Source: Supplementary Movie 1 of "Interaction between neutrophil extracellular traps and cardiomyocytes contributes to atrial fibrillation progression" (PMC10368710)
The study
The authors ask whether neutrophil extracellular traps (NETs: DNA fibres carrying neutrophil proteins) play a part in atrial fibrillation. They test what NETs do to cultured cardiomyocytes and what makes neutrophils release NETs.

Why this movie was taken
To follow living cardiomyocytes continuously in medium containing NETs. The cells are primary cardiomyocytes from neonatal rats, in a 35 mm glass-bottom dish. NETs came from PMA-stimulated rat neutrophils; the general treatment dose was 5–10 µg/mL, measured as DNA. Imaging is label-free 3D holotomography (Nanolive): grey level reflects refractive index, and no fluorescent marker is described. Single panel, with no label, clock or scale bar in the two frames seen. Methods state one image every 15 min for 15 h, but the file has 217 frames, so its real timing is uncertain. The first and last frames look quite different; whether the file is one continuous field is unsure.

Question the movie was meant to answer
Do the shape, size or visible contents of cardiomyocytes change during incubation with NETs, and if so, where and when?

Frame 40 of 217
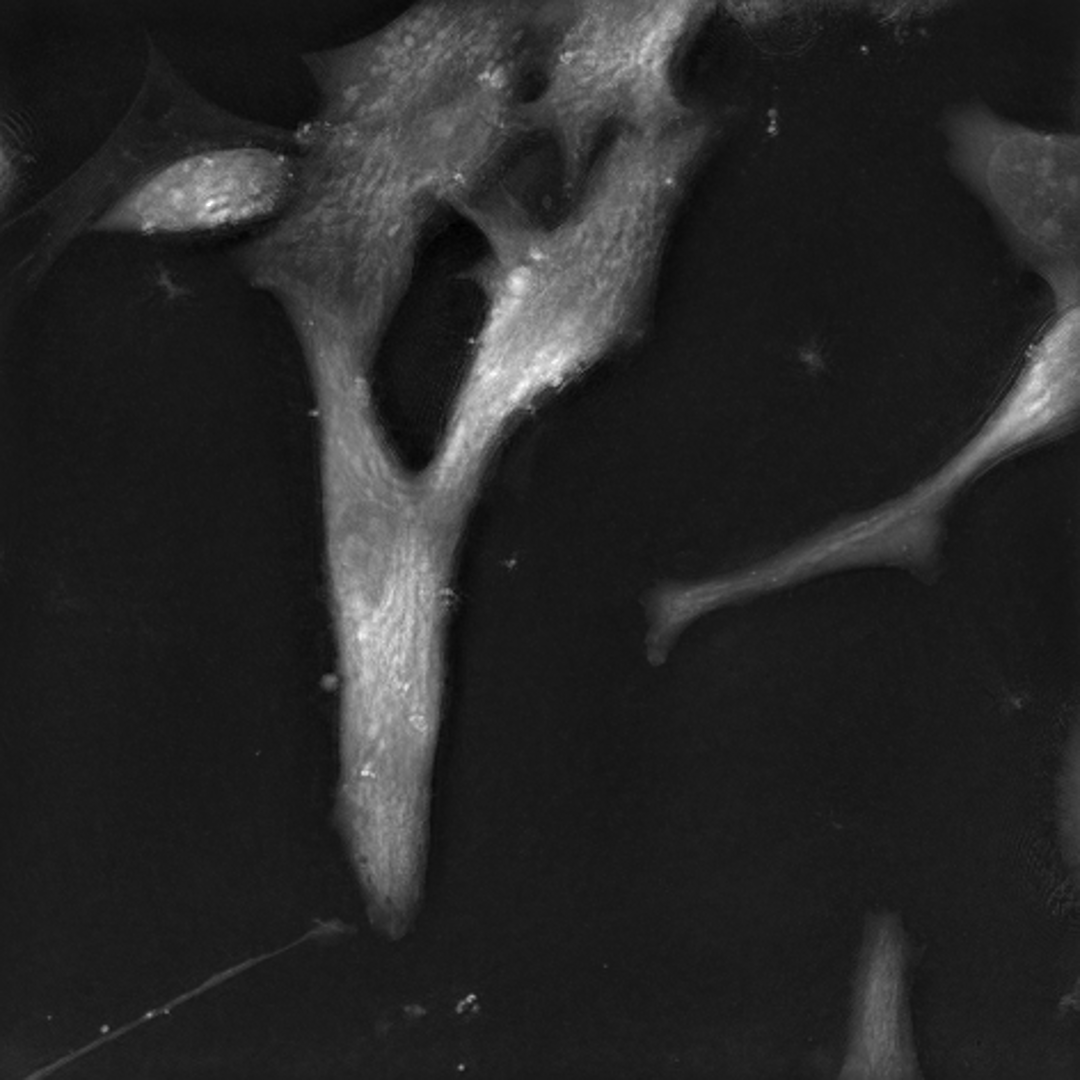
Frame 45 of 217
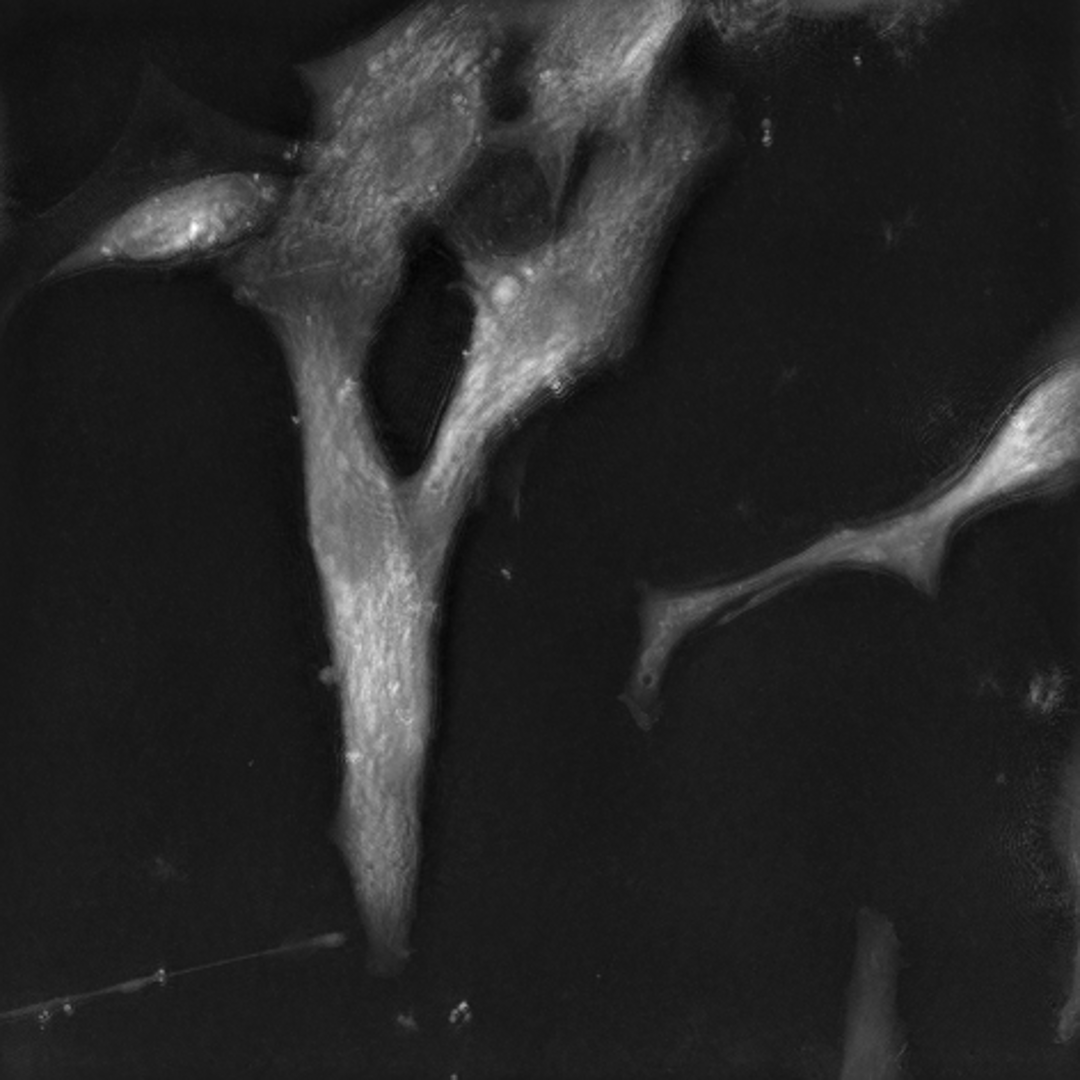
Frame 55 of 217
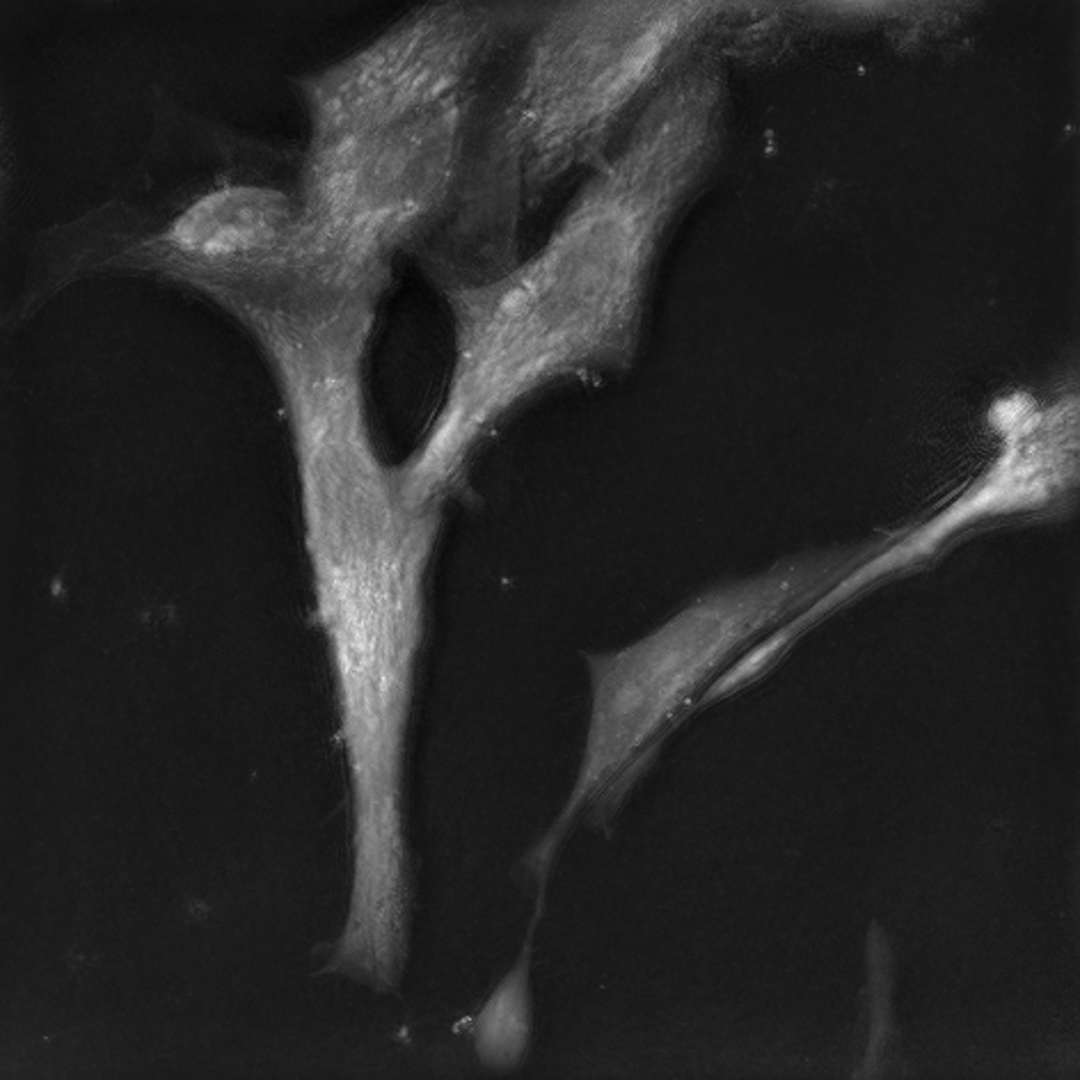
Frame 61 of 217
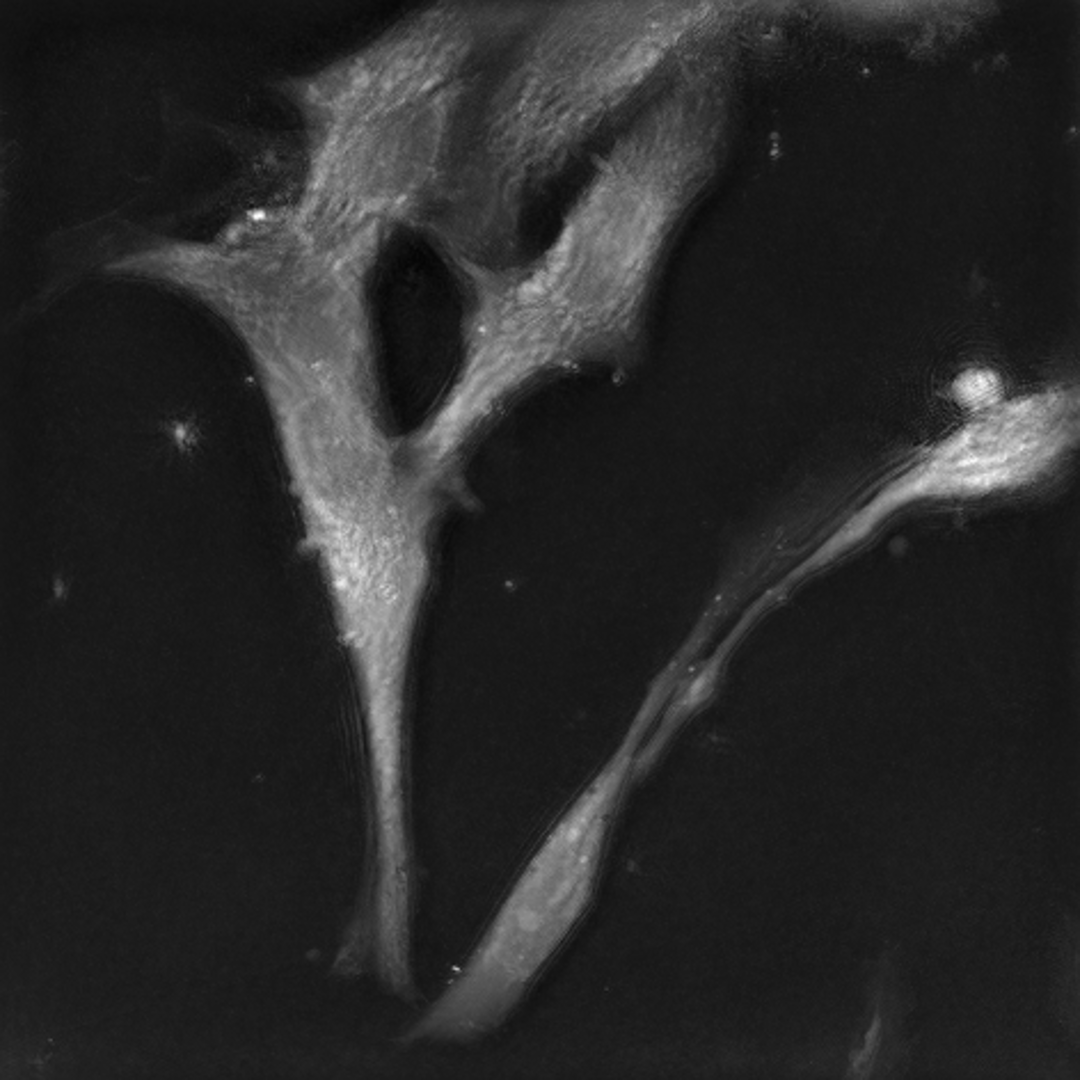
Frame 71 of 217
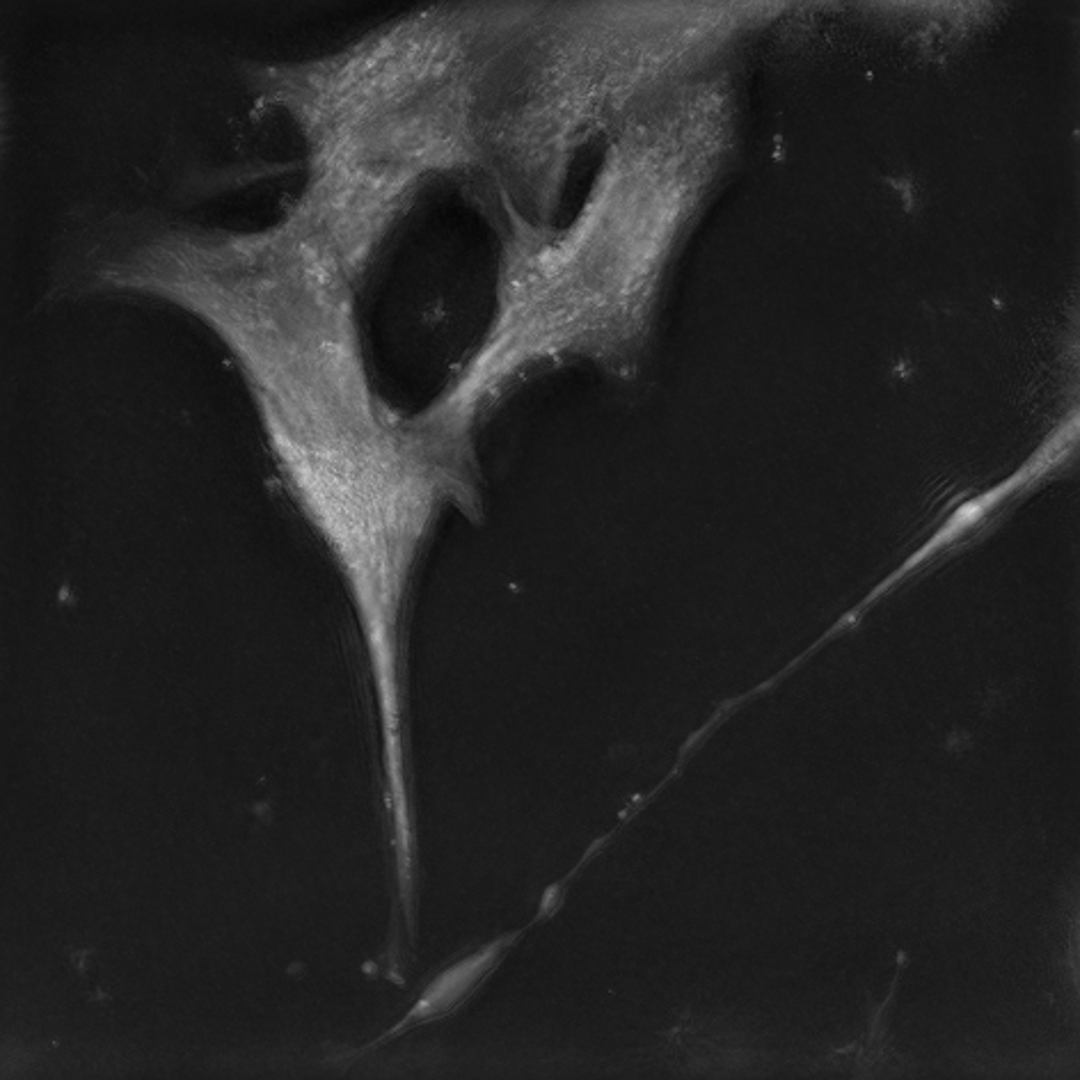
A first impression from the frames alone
Aligned fibrous grain gives way to a shell of compact perinuclear granules in a cell that survives. Seen: through about frames 38-45 this cell is dense and finely striped along its long axis. From 81-93 discrete granules appear around an increasingly clear nucleus, and by 161-217 they dominate while the general cytoplasm is fainter. The nucleus stays outlined and the cell keeps its contacts. Known: stressed or dedifferentiating cardiomyocytes can lose aligned myofibrils and fragment or cluster mitochondria around the nucleus. Inference: this could be sublethal remodelling (myofibril loss, mitochondrial fission or lysosome build-up). Flattening that unmasks organelles is the main rival explanation, and NET causation is untested here.

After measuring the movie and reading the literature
NET-bathed heart cell trades stripes for granules
One cultured rat heart cell bathed in neutrophil DNA traps lost its striped look and showed about twice as many bright granules near its nucleus while staying attached; the source paper already reports the granules, and only this one of four measured cells clearly gained them.

What could not be tested comes first: there is no untreated holotomography movie, no organelle label and no 3D index data, so whether neutrophil extracellular traps (NETs) cause the change, and what the granules are, stay open.

What is seen: the right-hand cell of the network is dense, stretched and striped in frames 38-64. From about frame 76-81 compact granules surround its visible nucleus, and by the end its cytoplasm is dim and granular while it stays attached. Within outlines, granule density doubled (5.3 to 10.7 per 10,000 square pixels) and alignment fell from 0.40 to 0.23. Around the nucleus granules rose from about 4-6 to 10-17, mostly over frames 70-87, with background constant near 0.1. The striping was not the starting state; it peaked while the cell was stretched.

How general: I measured three neighbouring cells. Alignment fell in 4 of 4 cells. Granule density rose clearly only in the named cell (1 of 4): the left cell was mixed, the upper-left fell and the upper-right showed no trend, although it looked more granular as it dimmed. That warns that dimming alone can make a cell look granular, and I withdraw my earlier by-eye claim of repetition.

For the named cell, simple unmasking by flattening is not enough: frames 52 and 136 are similarly bright over the nucleus, the ring at 136 is if anything brighter, yet it holds more than twice the granules. A brightness-adjusted test over the whole field also gives a rise, but it pools cells, debris and migrants, and the per-cell result limits it. I put a true rise in this cell at about 60%. Tension release as a trigger is not supported: the strand to its neighbour is still joined while granules appear.

Holotomography with labels elsewhere shows that mitochondria, lipid droplets and swollen late endosomes could all look like this. Sarcomere disassembly within 6 h of unloading is known in this cell type, but here it is inferred from texture only.

The paper already makes the central claim. The movie caption states cardiomyocyte atrophy and an increase of perinuclear granules, the text repeats it and uses it to motivate autophagy tests, and Fig. 1e shows this very cell. Controls exist for p62, LC3B and mitochondrial assays in other dishes. What is left is small: counts, texture loss and the variation between cells. Published hour labels do not map evenly onto frames, so no rates are given. Low interest.

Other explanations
1. Flattening only, unmasking organelles already there (about 30%). For: grey falls; contrast relative to local brightness follows dimness and was already 8.5 per 10^4 px2 in the thin cell of frame 1 against 1.5-2.0 at 38-64; upper-right cell looks granular when dim although its spot density does not rise. Against: brightness-matched ring rise in the named cell. 
2. NET fragments or cell remnants stuck on or engulfed (about 10%). For: clumps drift and stick, and the paper notes sticking remnants. Against: ring pattern follows the nucleus for 130 frames; background density flat. 
3. Cause is culture change, wash, ageing or imaging stress rather than NETs: independent of 1-2, untested, cannot be excluded. 
4. Release of tension as trigger: tested and weakened. I had written that the strand to the left cell is lost at the step; frames 66-88 show it still joined while granules appear at 76-84. 
5. Not a cardiomyocyte: the paper labels the network CM without a marker; no striations resolved.

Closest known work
Nearest: PMC10368710 (opened), the source: same movie, same granule increase and atrophy, autophagy reading. Left as new: only the counts, the texture-alignment loss (4 of 4 cells) and the finding that 3 of 4 cells do not clearly gain granules. PMC6922317 (opened): holotomography with matched labels; mitochondria and lipid droplets visible, Fis1 overexpression gives perinuclear collapsed round mitochondria, U18666A gives perinuclear late endosomes over 10 h in HeLa; same image change, other cells and causes. PMC11285078 (opened): neonatal rat myocytes lose alpha-actinin within 6 h of unloading; no NETs or granules. PMC10923748 (opened, passages): NETs and cardiomyocyte ferroptosis under doxorubicin; no live granule build-up in passages read. PMC7010707 (abstract only): perinuclear lysosomes in autophagy.

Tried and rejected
Went against my reading: upper-left spots fell, upper-right flat, left mixed with a dip to 3.8 at frame 81; strand not lost at the step, so the tension-release trigger is dropped; relative-contrast density dropped as evidence because it tracks dimness and is already high at frame 1. Uniform haze test is uninformative because the filter ignores a constant. Splice or background-level jump: none found; focus was not measured separately. Polygons are hand-drawn; single-frame spot counts are small (10-33 per cell).

